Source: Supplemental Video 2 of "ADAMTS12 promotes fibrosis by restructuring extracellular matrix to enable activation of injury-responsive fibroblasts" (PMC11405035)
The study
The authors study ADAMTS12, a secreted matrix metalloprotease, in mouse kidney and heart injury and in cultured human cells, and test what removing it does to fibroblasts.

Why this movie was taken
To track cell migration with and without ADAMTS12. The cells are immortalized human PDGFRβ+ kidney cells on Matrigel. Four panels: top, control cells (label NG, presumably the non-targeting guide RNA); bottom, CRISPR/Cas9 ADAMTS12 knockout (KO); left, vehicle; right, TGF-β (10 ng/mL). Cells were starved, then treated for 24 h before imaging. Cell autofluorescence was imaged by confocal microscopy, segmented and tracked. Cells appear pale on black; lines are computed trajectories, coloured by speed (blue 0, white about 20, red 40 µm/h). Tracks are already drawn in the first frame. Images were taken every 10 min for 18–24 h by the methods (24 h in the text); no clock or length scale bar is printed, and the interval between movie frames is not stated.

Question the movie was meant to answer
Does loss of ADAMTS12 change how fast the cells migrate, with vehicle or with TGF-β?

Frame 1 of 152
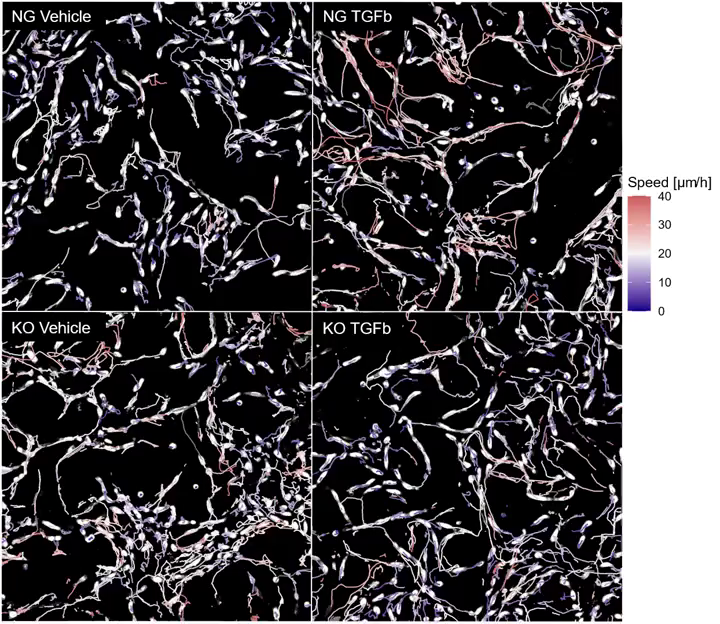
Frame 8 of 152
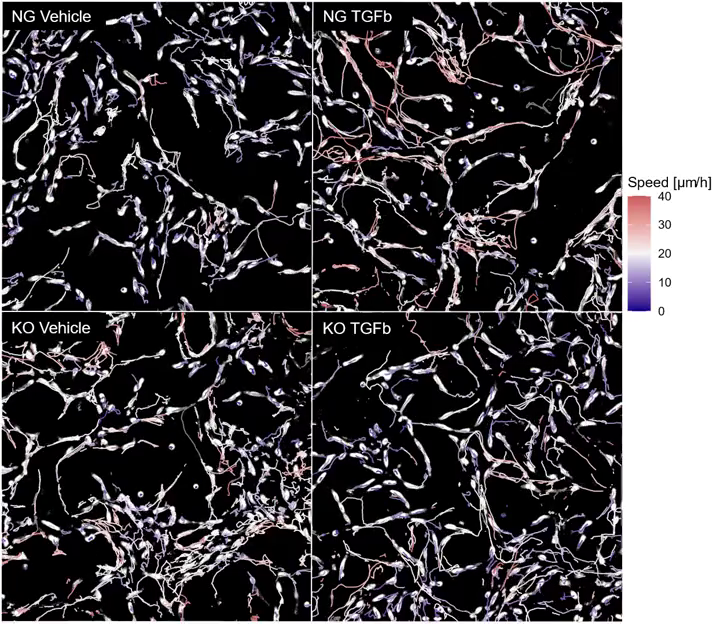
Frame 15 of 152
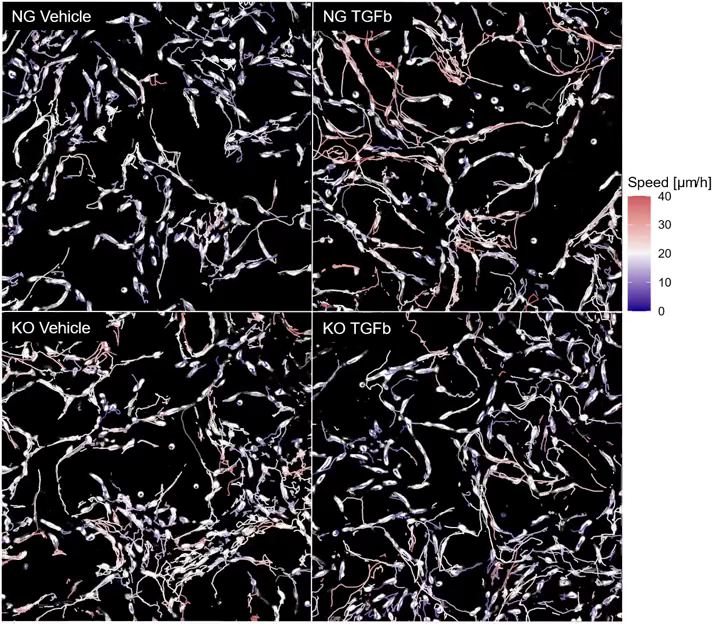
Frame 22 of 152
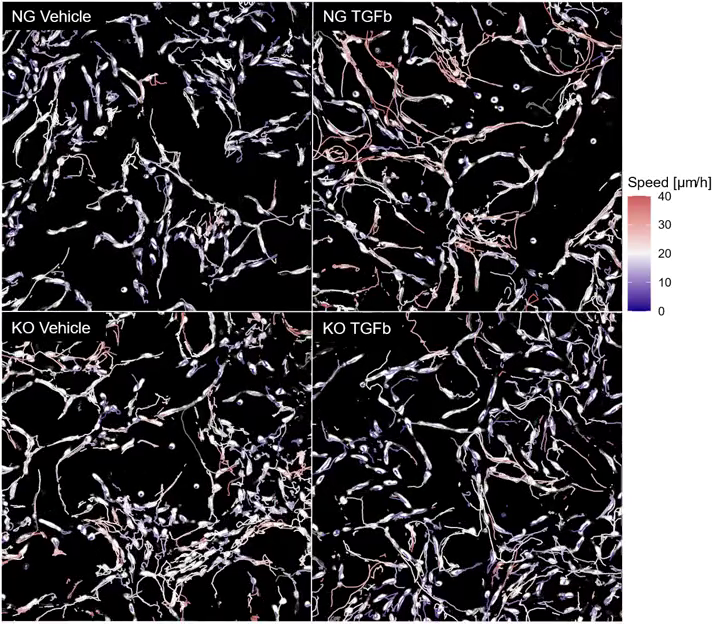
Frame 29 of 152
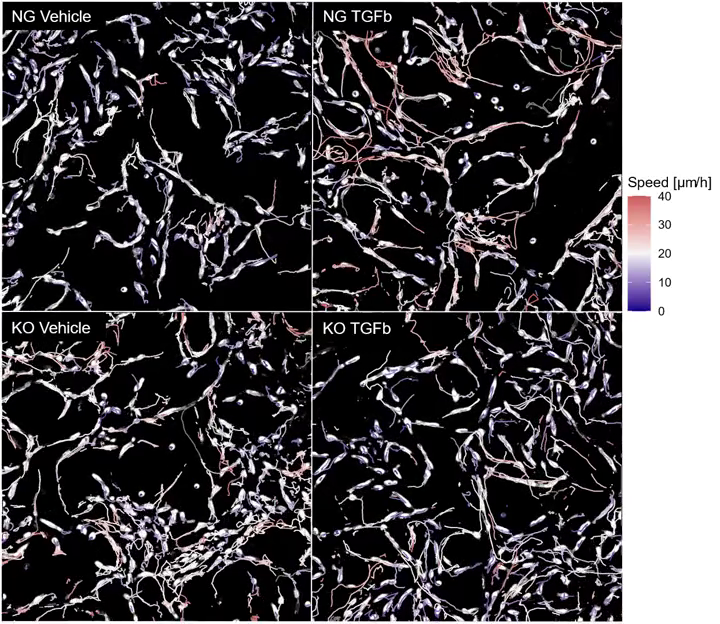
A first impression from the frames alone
Losing ADAMTS12 goes with opposite motility changes with and without TGF-β. Clearly fast tracks fill about 15% of drawn track area in TGF-β controls and 2% in TGF-β-treated knockouts, but 7% in knockout vehicle and under 1% in control vehicle. Late body motion has the same crossed pattern: TGF-β controls about 1.5 times TGF-β-treated knockouts, knockout vehicle about 1.7 times control vehicle. A simple loss of motility would not make vehicle knockouts more active. Inference: ADAMTS12 may restrain basal crawling yet be needed for the TGF-β response, for example by setting how firmly cells grip matrix. A clonal or density difference is an equally live explanation with one field per condition.

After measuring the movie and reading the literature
Known crossed speed effect of losing ADAMTS12
Cells lacking ADAMTS12 crawl faster than controls without TGF-β but slower with it, as the paper already states and plots; in this one movie the body-motion gap shows only as the recording goes on.

The question is whether removing ADAMTS12, a secreted protease, changes how fast human kidney PDGFRβ+ cells crawl, and whether TGF-β alters the answer. The first reader saw a crossed pattern: knockouts faster than controls in vehicle, slower in TGF-β.

The limits come first. The movie holds one field for each of four conditions. Replicate wells, a second clone or guide, and rescue under TGF-β are missing and cannot be run here.

The pattern is in the pixels. Tracks above 25 µm/h fill 11.8% of track area in TGF-β controls, 4.4% in vehicle knockouts, 2.0% in TGF-β knockouts and 0.7% in vehicle controls. Late in the recording, bodies tracked without colour agree: vehicle knockouts move 1.52 times vehicle controls and TGF-β controls 1.47 times TGF-β knockouts. Both gaps hold in 9 of 9 tiles and 3 of 3 density bins, from 233 to 264 tracks per condition. Raw changed pixels agree. Frames 118-152 replay the start and were left out.

Some measurements go the other way. In the first third both ratios have intervals spanning 1, vehicle knockouts beat the vehicle-control median in only 2 of 9 tiles, and under one setting they are slower (0.82 [0.68-0.96]). Over the whole movie the vehicle difference in body motion is unresolved (1.08 [0.93-1.24]).

The finding is not new. The paper says knockouts "migrated faster at baseline" and that loss "severely blunted the migratory response to TGF-β", citing this movie. Figure 5E plots all four groups, roughly a dozen fields each, with the comparisons starred and three experiments. It also shows TGF-β slowing the knockouts.

The interpretation is half supported. A need for ADAMTS12 in the TGF-β response fits Figure 5E. Active but not dead enzyme speeds up knockout cells, and HMCN1 knockdown slows the active-enzyme cells, but those assays had no TGF-β. For the same reason they bear on basal crawling, where active enzyme raises speed: evidence against a basal brake. The fast vehicle knockout is more likely clonal or adaptive (inference). Matrix grip was not measured.

Nearest outside work: a review reports that ADAMTS-12 raises breast cancer cell migration unless fibulin-2 is present; bladder and cervical cancer studies find it promotes migration. I found no independent report of the crossover.

Verdict: confirmed, and in the source paper. Only the late opening of the gap is unplotted in what I viewed, and it rests on four fields.

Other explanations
Clone history or adaptation behind the fast vehicle knockout: about 60%. For: one guide named, single cells sorted, one mutant sequence shown, rescue runs opposite to restraint. Against: predicted off-targets were excluded by sequencing. The expression PCA does not settle it: 3 of 4 controls lie far from the 4 knockouts on PC1, but Control 4 shares their PC1 side.
Crowding: about 10% as the sole cause of either gap, since both late gaps survive density matching in 3 of 3 bins. It may enlarge the vehicle gap (late ratio about 1.2 sparse, 2.1 crowded).
Later slowing from medium, nutrient or light stress that KO vehicle and control TGF-β resist: about 40% as the account of the late opening; untested.
Drift, focus or detection: under 5%. Drift <1 px, edge energy flat, blob counts up 6-13% in 4 of 4 panels.
Colour scaling: under 5%; one colour bar, and uncoloured motion agrees late.

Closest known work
PMC11405035 (source, passages and figures opened): same result, same movie. Left over: only speed against recording time.
PMC8119882 (review, passages opened): nearest precedent for context dependence; it says ADAMTS-12 raises migration of breast cancer cells, but with fibulin-2 present this is blocked. Differs: no knockout fibroblasts and no TGF-β crossover in the passages read.
PMC11795591 (passages opened): overexpression raises and knockdown lowers bladder cancer cell migration; no crossover.
PMC10465472 (passages opened): overexpression promotes cervical cancer cell migration and ADAMTS12 interacts with TGF-β pathway proteins; no knockout crossover.
PMC13246882 (trophoblasts, not opened).

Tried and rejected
Whole-movie body speed did not separate the vehicle cultures (1.08 [0.93-1.24]). My earlier view that the vehicle gap is confined to crowded places was dropped: late in the movie it is present in 3 of 3 density bins. Drift correction changed nothing. Red-minus-blue counts gave 9.7, 2.6, 0.7, 0.3%, same order. Supplemental Video 1 is echocardiography. Six searches found no independent report of the crossover.

